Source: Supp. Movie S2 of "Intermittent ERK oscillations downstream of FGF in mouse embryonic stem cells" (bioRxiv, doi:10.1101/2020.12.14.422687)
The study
The authors use live sensors in mouse embryonic stem cells to measure the activity of the kinase ERK in single cells under continuous FGF stimulation.

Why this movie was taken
To control the ligand from outside, the cells carry a loss-of-function mutation in Fgf4, the main ligand that activates ERK in these cells. Recombinant FGF4 is then added at a set dose: 0 (top left), 2.5 (top right), 5 (bottom left) or 20 ng/ml (bottom right). Cells were kept at their dose for 24 h, and the medium was replenished 4 h before recording. Grey shows the sensor ERK-KTR-mClover. When ERK phosphorylates it, it leaves the nucleus, so a nucleus dark relative to its cytoplasm means high ERK activity and a more even signal means low activity. The images are single confocal planes. Short recordings in the study were taken every 20 s; the printed clock runs from 0 to 84 min. Scale bar 20 µm.

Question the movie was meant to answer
How does sensor localisation in single cells behave over time under constant conditions, and does this depend on FGF4 dose?

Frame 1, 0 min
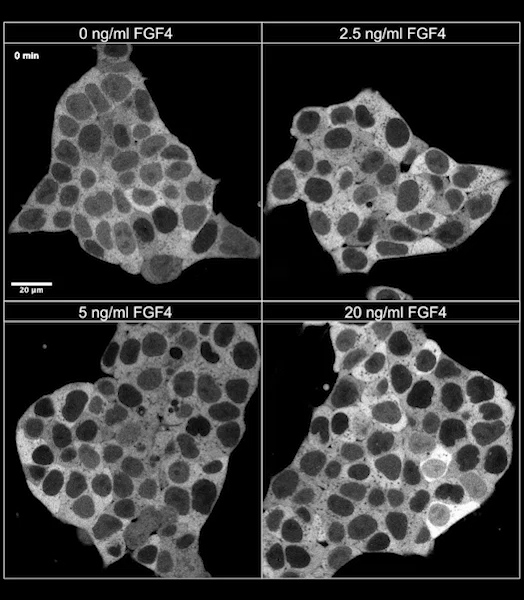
These mouse embryonic stem cells grow as tight colonies and normally supply their own FGF4, which acts through FGF receptors and the RAS–RAF–MEK relay to activate ERK, a kinase that moves them out of naive pluripotency. Known negative feedback, through ERK acting on upstream components and through induced phosphatases and Sprouty proteins, can restrain this relay, so a constant ligand need not give constant ERK activity. Because Fgf4 is lost here, the added dose sets most of the input, and the sensor, which shuttles in minutes, will show whether each cell holds a level or fluctuates.

After a day at fixed dose, the colonies already differ. Without FGF4, most nuclei are only modestly darker than their cytoplasm (median nuclear signal about 56% of cytoplasmic), indicating low ERK activity, yet three are strongly sensor-depleted; residual input from other ligands or serum could explain these. The median falls to about 42% already at 2.5 ng/ml and 38% at 20 ng/ml, and the deepest exclusion is at 5 and 20 ng/ml. Cells sharing a dose still disagree: at 20 ng/ml, very dark nuclei lie beside a few that keep 60–75% of the cytoplasmic signal. Two of those cells express more sensor, so the nuclear-to-cytoplasmic contrast matters, not nuclear brightness. One frame cannot separate stable cell-to-cell differences from cells caught at different phases of changing activity.

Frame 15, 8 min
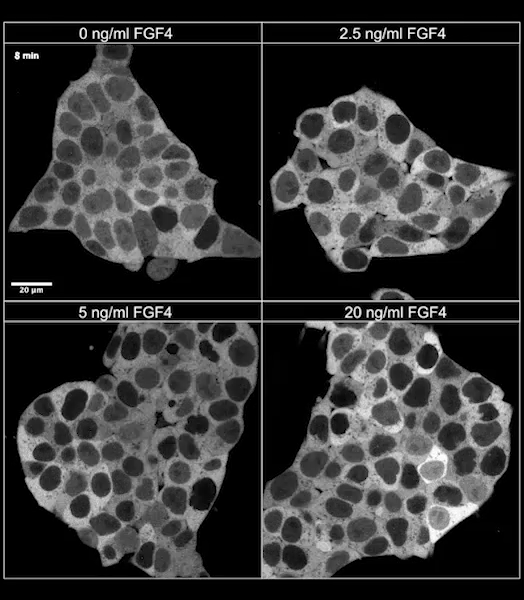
ERK activity changes within minutes in some cells even though the ligand is held constant, so part of the earlier disagreement between neighbours reflects changing states. At 20 ng/ml, an upper-edge cell empties its nucleus of sensor by 2–3 min, refills it by about 5 min and empties it again by 8 min, already a short ERK pulse rather than a one-way drift, while a cell on the opposite edge only darkens. At 5 ng/ml, one nucleus empties within the first minute or two and stays dark, while a neighbour partly refills. At 2.5 ng/ml, some nuclei also darken. Asynchronous, opposite changes argue against a shared disturbance; shifting balance between MEK drive and feedback or phosphatases is a likely cause. Other cells hold their state, including the bright, high-expressing nuclei at 20 ng/ml.

Cells also divide at this dose range: near the lower margin at 5 ng/ml, a body with evenly spread sensor separates into two within 1–2 min.

Without FGF4, most nuclei barely change. One strongly depleted nucleus loses its boundary at about 7–8 min and its sensor evens out, probably through nuclear-envelope breakdown at mitotic entry rather than falling ERK activity. Pre-mitotic depletion may not report ERK alone: in zebrafish embryos the original ERK-KTR also responds to Cdk1 (PMC7615346).

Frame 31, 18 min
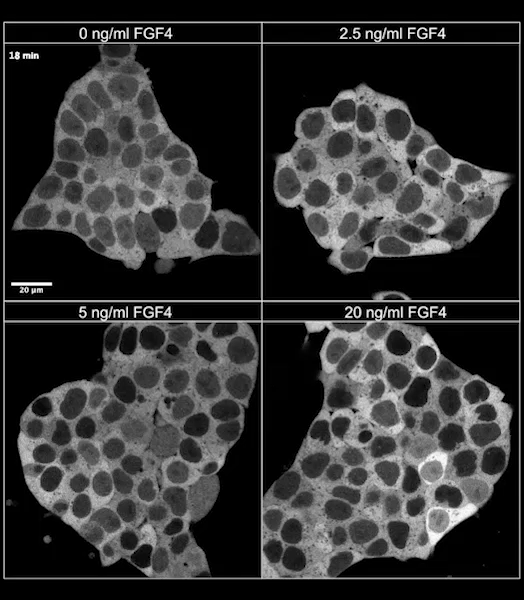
Single cells repeat their ERK pulses, so constant FGF4 can drive recurrent activity rather than one-way drift. At 20 ng/ml, the upper-edge cell begins refilling its sensor-depleted nucleus within about 2 min of its 8-min low, is fullest near 15 min, then empties it again by 17–18 min; a nearby nucleus is darkest near 10 and 18 min. At 2.5 ng/ml, one nucleus darkens to about 11 min, then refills, so pulsing is not limited to the high dose. Spacing of roughly 8–10 min suggests fast feedback, probably ERK inhibiting its upstream activators; transcriptional feedback alone seems too slow. The high-expressing cells at 20 ng/ml stay bright-nucleated, so pulsing is not universal.

Without FGF4, most cells hold steady, though the nucleus at the colony's tip loses sensor between about 13 and 16 min and stays darker to 18 min, from residual ERK input or pre-mitotic kinase activity.

At 5 ng/ml, two strongly depleted cells, one beside the central gap at 13–15 min and one at the edge at 14–16 min, become uniform, and the edge cell begins to round up. This is consistent with mitotic entry rather than ERK pulses ending.

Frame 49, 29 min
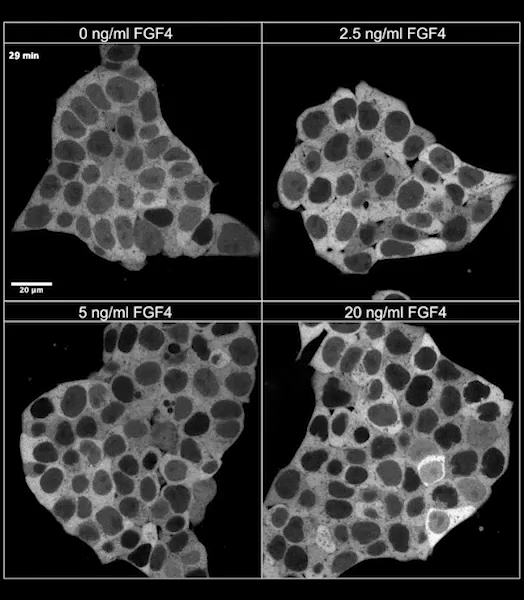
ERK activity keeps pulsing asynchronously at constant dose. At 20 ng/ml, the upper-edge nucleus that was strongly sensor-depleted at 17–18 min starts refilling by about 21 min, is fullest near 25 min, then empties again by 27–28 min, a spacing of about 10–11 min that is still consistent with fast feedback on the RAF–MEK relay. At 2.5 ng/ml, a left-edge nucleus refills while a nearby one darkens, so cells sharing a dose still run independently. The high-expressing cells at 20 ng/ml keep bright nuclei; their abundant sensor may saturate the available ERK, so they need not be signalling less. Two neighbours of ordinary brightness have equally pale nuclei, however, so sensor abundance is not the only possible reason.

Division adds a different signature. At 20 ng/ml, a right-edge nucleus stays dark until about 27 min, then its sensor becomes almost uniform by 29 min, probably through envelope breakdown. The tip cell without FGF4 contrasts with this: its nucleus regains sensor by 21–23 min but keeps its outline, which fits ERK activity falling after a brief rise better than mitotic entry. Residual ligand may therefore still trigger an occasional pulse. Two other strongly depleted nuclei there persist, and most cells stay steady.

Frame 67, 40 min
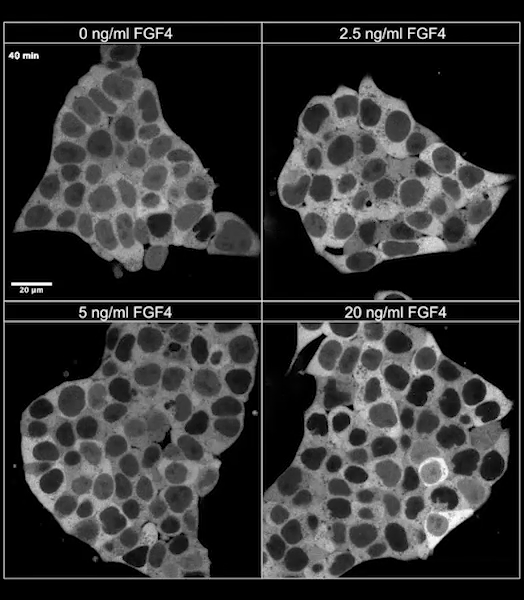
ERK activity in the pulsing upper-edge cell at 20 ng/ml completes another cycle: sensor refills its nucleus by about 32 min, leaves by 34–35 min and returns by 38 min. A spacing of roughly 7 min, shorter than before, still fits fast feedback on the RAF–MEK relay and shows that the pulses recur without a strict period. Several neighbours stay strongly sensor-depleted throughout, while the high-expressing cells keep bright nuclei, so one dose supports both pulsing and sustained states. At 5 ng/ml, a right-edge nucleus also ends darker.

Cleavage now shows that the loss of nuclear contrast marked mitosis. Without FGF4, the cell whose depleted nucleus dissolved at 7–8 min elongates and splits at about 31–32 min, one daughter staying in the colony and the other bulging out below it. At 5 ng/ml, the rounded edge cell cleaves at 29–31 min, about 15 min after its nucleus became uniform. Sensor depletion therefore preceded division in both, with and without FGF4.

Most other nuclei without FGF4 hold steady, and the tip nucleus stays pale and outlined. Two strongly depleted nuclei persist, one now lobed. At 20 ng/ml, the right-edge cell remains uniform, consistent with ongoing mitosis.

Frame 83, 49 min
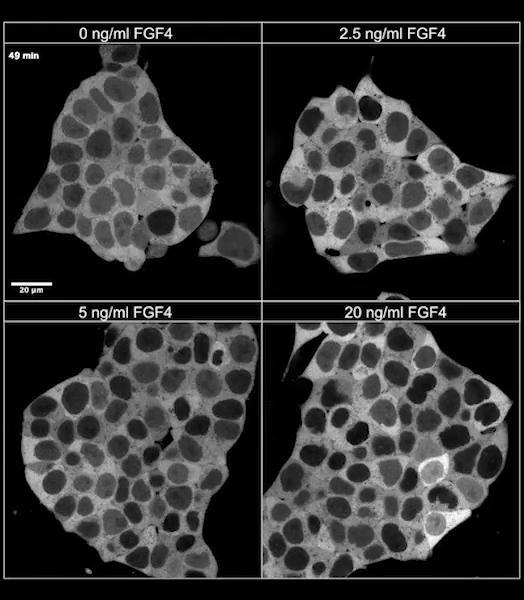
Without FGF4, the strongest sensor depletion again precedes what looks like mitosis. The lobed, dark nucleus beside the tip cell loses its contrast by 42–43 min; the cell then rounds and separates from the colony as a sphere by about 46–47 min. Envelope breakdown and mitotic rounding fit best, strengthening the case that mitotic kinases, rather than ERK alone, can empty these nuclei. Chromosomes are unlabelled and no cleavage has appeared, so detachment or death remains possible. The tip cell loses contact with the colony but keeps its pale, outlined nucleus. One strongly depleted nucleus persists; the other cells stay steady.

With FGF4, ERK keeps switching on cell by cell, even soon after division. At 5 ng/ml, a daughter of the edge cell flattens back against the colony, shows a nucleus again by about 41 min and empties it sharply of sensor between 44 and 46 min, some 15 min after cleavage. This fits a newborn cell responding to FGF4 once its nuclear envelope works. A right-edge nucleus lightens by 42–43 min and darkens again by 45 min. At 2.5 ng/ml, the nucleus beneath the apex empties sharply by about 48–49 min while its neighbour partly refills. Such independent timing still favours cell-intrinsic feedback. At 20 ng/ml, many nuclei remain strongly depleted.

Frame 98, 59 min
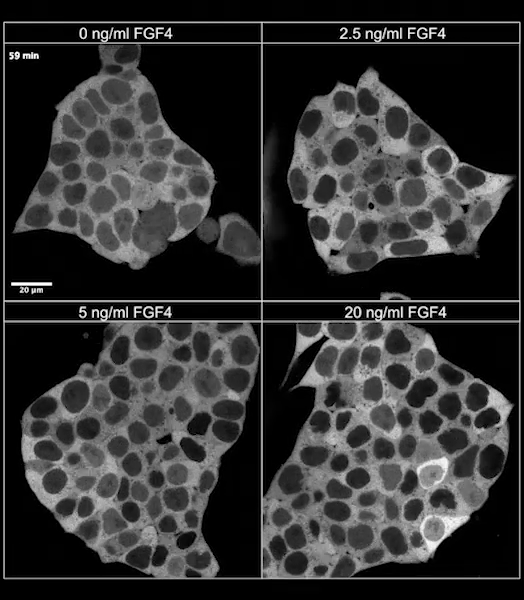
ERK activity completes whole pulses within this interval. At 20 ng/ml, the upper-edge cell followed from the start begins filled, empties to its darkest at about 53–54 min, then refills by 59 min. At 2.5 ng/ml, the strongly depleted nucleus beneath the apex refills by 53–54 min, ending a pulse of roughly 6 min. A nucleus near the left edge is darkest at about 51 min, lightens, then darkens again by 59 min. Similar timing at both doses suggests that fast feedback in each cell sets pulse duration, while dose may affect how often or how many cells pulse. At 5 ng/ml, two nuclei beside the central gap darken while one just above it refills.

Without FGF4, the remaining strongly depleted nucleus stays dark until about 55 min, then its sensor spreads evenly through the cell by 57 min. This repeated sequence again favours mitotic envelope breakdown over an ERK pulse ending. The cell now lies against the two daughters from the division at 31–32 min, which carry similar signal, so the three look almost like one large body. Most neighbours remain steady; the detached sphere shows no cleavage, leaving its fate unresolved.

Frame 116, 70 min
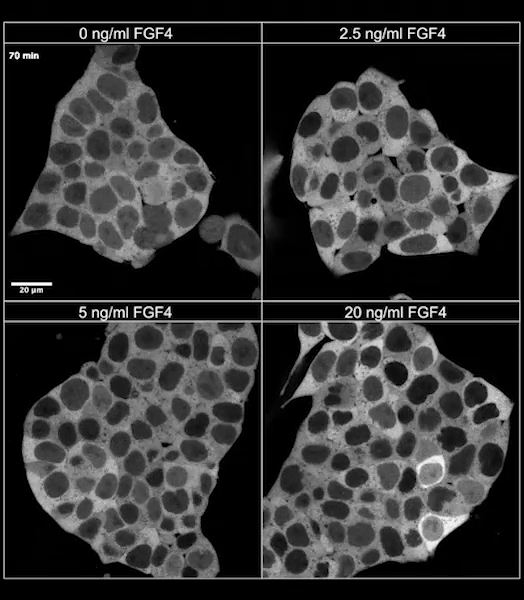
ERK activity goes through a complete, sharp pulse in one cell at 2.5 ng/ml. A small nucleus in the left half of that colony starts only modestly depleted, darkens by 60 min, is strongly emptied at 62–64 min, then refills by 66 min. Neighbours do not follow, and full activation is therefore possible at a low dose, which favours dose setting how often or how many cells pulse rather than pulse height. The rapid return again suggests feedback and phosphatases acting within minutes. At 5 ng/ml, a left-edge nucleus is darkest near 62 min, then lightens. At 20 ng/ml, an upper nucleus empties by 66 min and partly refills by 70 min, others stay depleted, and the upper-edge cell that pulsed repeatedly now stays filled. A lobed nucleus near the bright-nucleated cells, darkest at 65–68 min, quickly loses contrast by 70 min, which could be a pulse ending or mitotic entry.

Without FGF4, the detached tip cell also pulses: its nucleus loses about a third of its signal by 65–66 min while its cytoplasm brightens, then partly refills by 69 min. Sensor export with an intact nucleus indicates occasional ERK activity from residual input. The cell that became uniform at 57 min remains uncleaved, distinct from the older daughters beneath it, one of which contains a small brighter patch. The main colony's nuclei are nearly all uniformly pale, fitting low, steady ERK activity. The detached sphere remains uncleaved.

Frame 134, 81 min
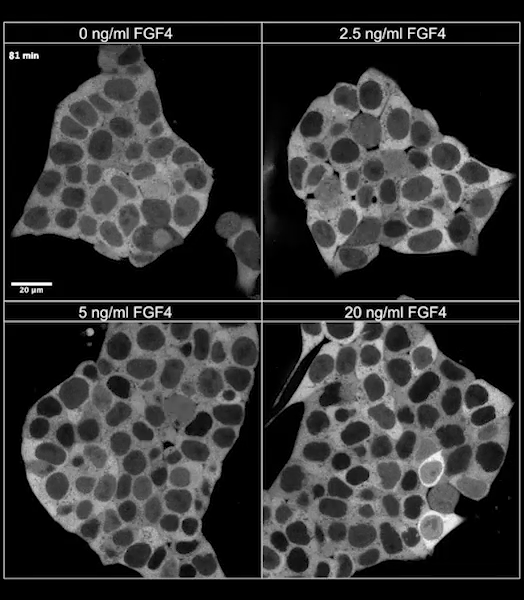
Several cells leave interphase in this interval, so many of the sharpest sensor changes now report mitosis rather than ERK pulses. At 20 ng/ml, the lobed nucleus between the high-expressing cells becomes uniform by 71–72 min, and the cell then stays rounded to 81 min, consistent with mitotic entry. At 5 ng/ml, an interior nucleus loses its boundary only between 79 and 81 min, and at 2.5 ng/ml four cells end with evenly spread sensor. At least two of those four had strongly depleted or darkening nuclei until breakdown, so depletion before mitosis is not special to cells without FGF4.

ERK pulsing continues in cells with intact nuclei. At 20 ng/ml, a strongly depleted upper nucleus refills within minutes of 70 min, while the one that pulsed at 66 min is darkest again around 76–77 min and refills by 81 min. At 2.5 ng/ml, the small nucleus that pulsed at 62–64 min empties again near 75 min.

Without FGF4, one daughter of the 31–32 min division shows a rounded, probable nucleus clearly brighter than its cytoplasm from about 73 min, roughly 1.7-fold by 77 min. Import may exceed export in a newborn cell with little ERK activity; its sister shows no such nucleus, so this is one case. Neighbours remain steadily pale; the detached sphere shows no cleavage.

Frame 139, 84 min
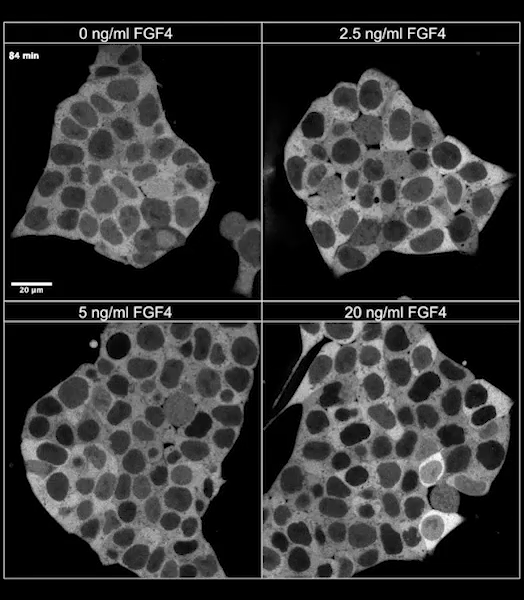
ERK activity is still changing cell by cell as the recording ends, 84 min into constant ligand. At 5 ng/ml, one nucleus near the top of the colony empties progressively to become one of the darkest there, while the strongly depleted nucleus just below it partly refills. At 2.5 ng/ml, a left-edge nucleus and one on the right flank darken as a lower interior nucleus refills. Opposite changes in cells sharing the same medium again point to feedback within each cell. The newly emptied, rounded nucleus at 5 ng/ml could also be pre-mitotic, which cannot be resolved now.

The cells that most recently became uniform at 2.5, 5 and 20 ng/ml stay so without cleaving.

Without FGF4, the main colony remains mostly pale, and the daughter above the lower margin keeps its sensor-rich nucleus, as expected with little ERK to export it. The cell beside it that became uniform at 57 min is still uncleaved, and a faint dark bar crosses it at 83–84 min, perhaps aligned chromosomes excluding the sensor. Overall, FGF4 permits pulses at every dose, alongside more sustained depletion at 20 ng/ml, while pulses without it are rare.

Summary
FGF4 drives ERK through FGF receptors and the RAS–RAF–MEK relay, while feedback and phosphatases restrain it. In these Fgf4-mutant cells the added dose sets most of the input, yet ERK activity was not constant at constant ligand. One upper-edge cell at 20 ng/ml emptied and refilled its nucleus of sensor from the first minutes to about 59 min, at irregular spacings of roughly 5–11 min, then stayed filled. Cells at 2.5 ng/ml also pulsed, one emptying its nucleus by 62–64 min and refilling it by 66 min. Neighbours pulsed independently, which favours fast feedback within each cell, though no feedback step was tested. Other cells, especially at 20 ng/ml, kept sensor-depleted nuclei. Without FGF4 most nuclei stayed pale and steady. The three strongly depleted at the start became uniform at about 7–8, 42–43 and 56–57 min, and the first of these cells cleaved at 31–32 min, which fits mitotic entry better than ERK pulses.

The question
The movie largely answers the question. ERK activity in single cells changes within minutes under constant FGF4: compare 49 with 59 min at 2.5 ng/ml, where the dark nucleus beneath the apex refills, and the recurrent pulses at 20 ng/ml from 8 to 53 min. Dose matters for overall activity: the median nuclear signal was about 56% of cytoplasmic without FGF4, 42% at 2.5 and 5 ng/ml, and 36% at 20 ng/ml. It also matters for pulsing: among nuclei followed for most of the movie, a drop of at least a quarter with return occurred in 1 of 36 without FGF4, 16 of 30 at 2.5, 48 of 58 at 5 and 41 of 57 at 20 ng/ml. Pulses lasted about 4 min at half height at each non-zero dose and differed little in size. Persistently depleted nuclei were commonest at 20 ng/ml (15 of 57). These counts come from one field per dose, in one plane, so the difference between 5 and 20 ng/ml is uncertain. In other mouse embryonic stem cells ERK pulses vanish under MEK inhibition (PMC10257726).

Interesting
Strongly sensor-depleted nuclei preceded mitosis with and without FGF4. Mitotic kinases may export the sensor, as Cdk1 does to the original ERK-KTR in zebrafish embryos (PMC7615346), or ERK may rise before division. I am fairly sure of the sequence, less of the cause. A DNA marker with a sensor that no longer binds cyclin–CDK1, plus MEK or CDK1 inhibitors, would separate these.

Daughters differed. At 5 ng/ml, one emptied its nucleus of sensor about 15 min after cleavage; without FGF4, one had a nucleus brighter than its cytoplasm from about 73 to 84 min, some 40 min after cleavage. FGF4 may decide how soon ERK restarts. With one cell each, confidence is low; tracking many divisions with and without FGF4 would test it.

Without FGF4, the tip cell lost nuclear sensor near 16–19 and 64–67 min and regained it at least partly, with its nucleus intact. Residual ligand or serum could cause this; an FGF receptor or MEK inhibitor would tell.

At 20 ng/ml, the highest-expressing cells kept bright nuclei throughout, but so did two neighbours of ordinary brightness. Abundant sensor may saturate ERK or the export machinery, or these cells may simply signal less; phospho-ERK staining in the same cells would decide.

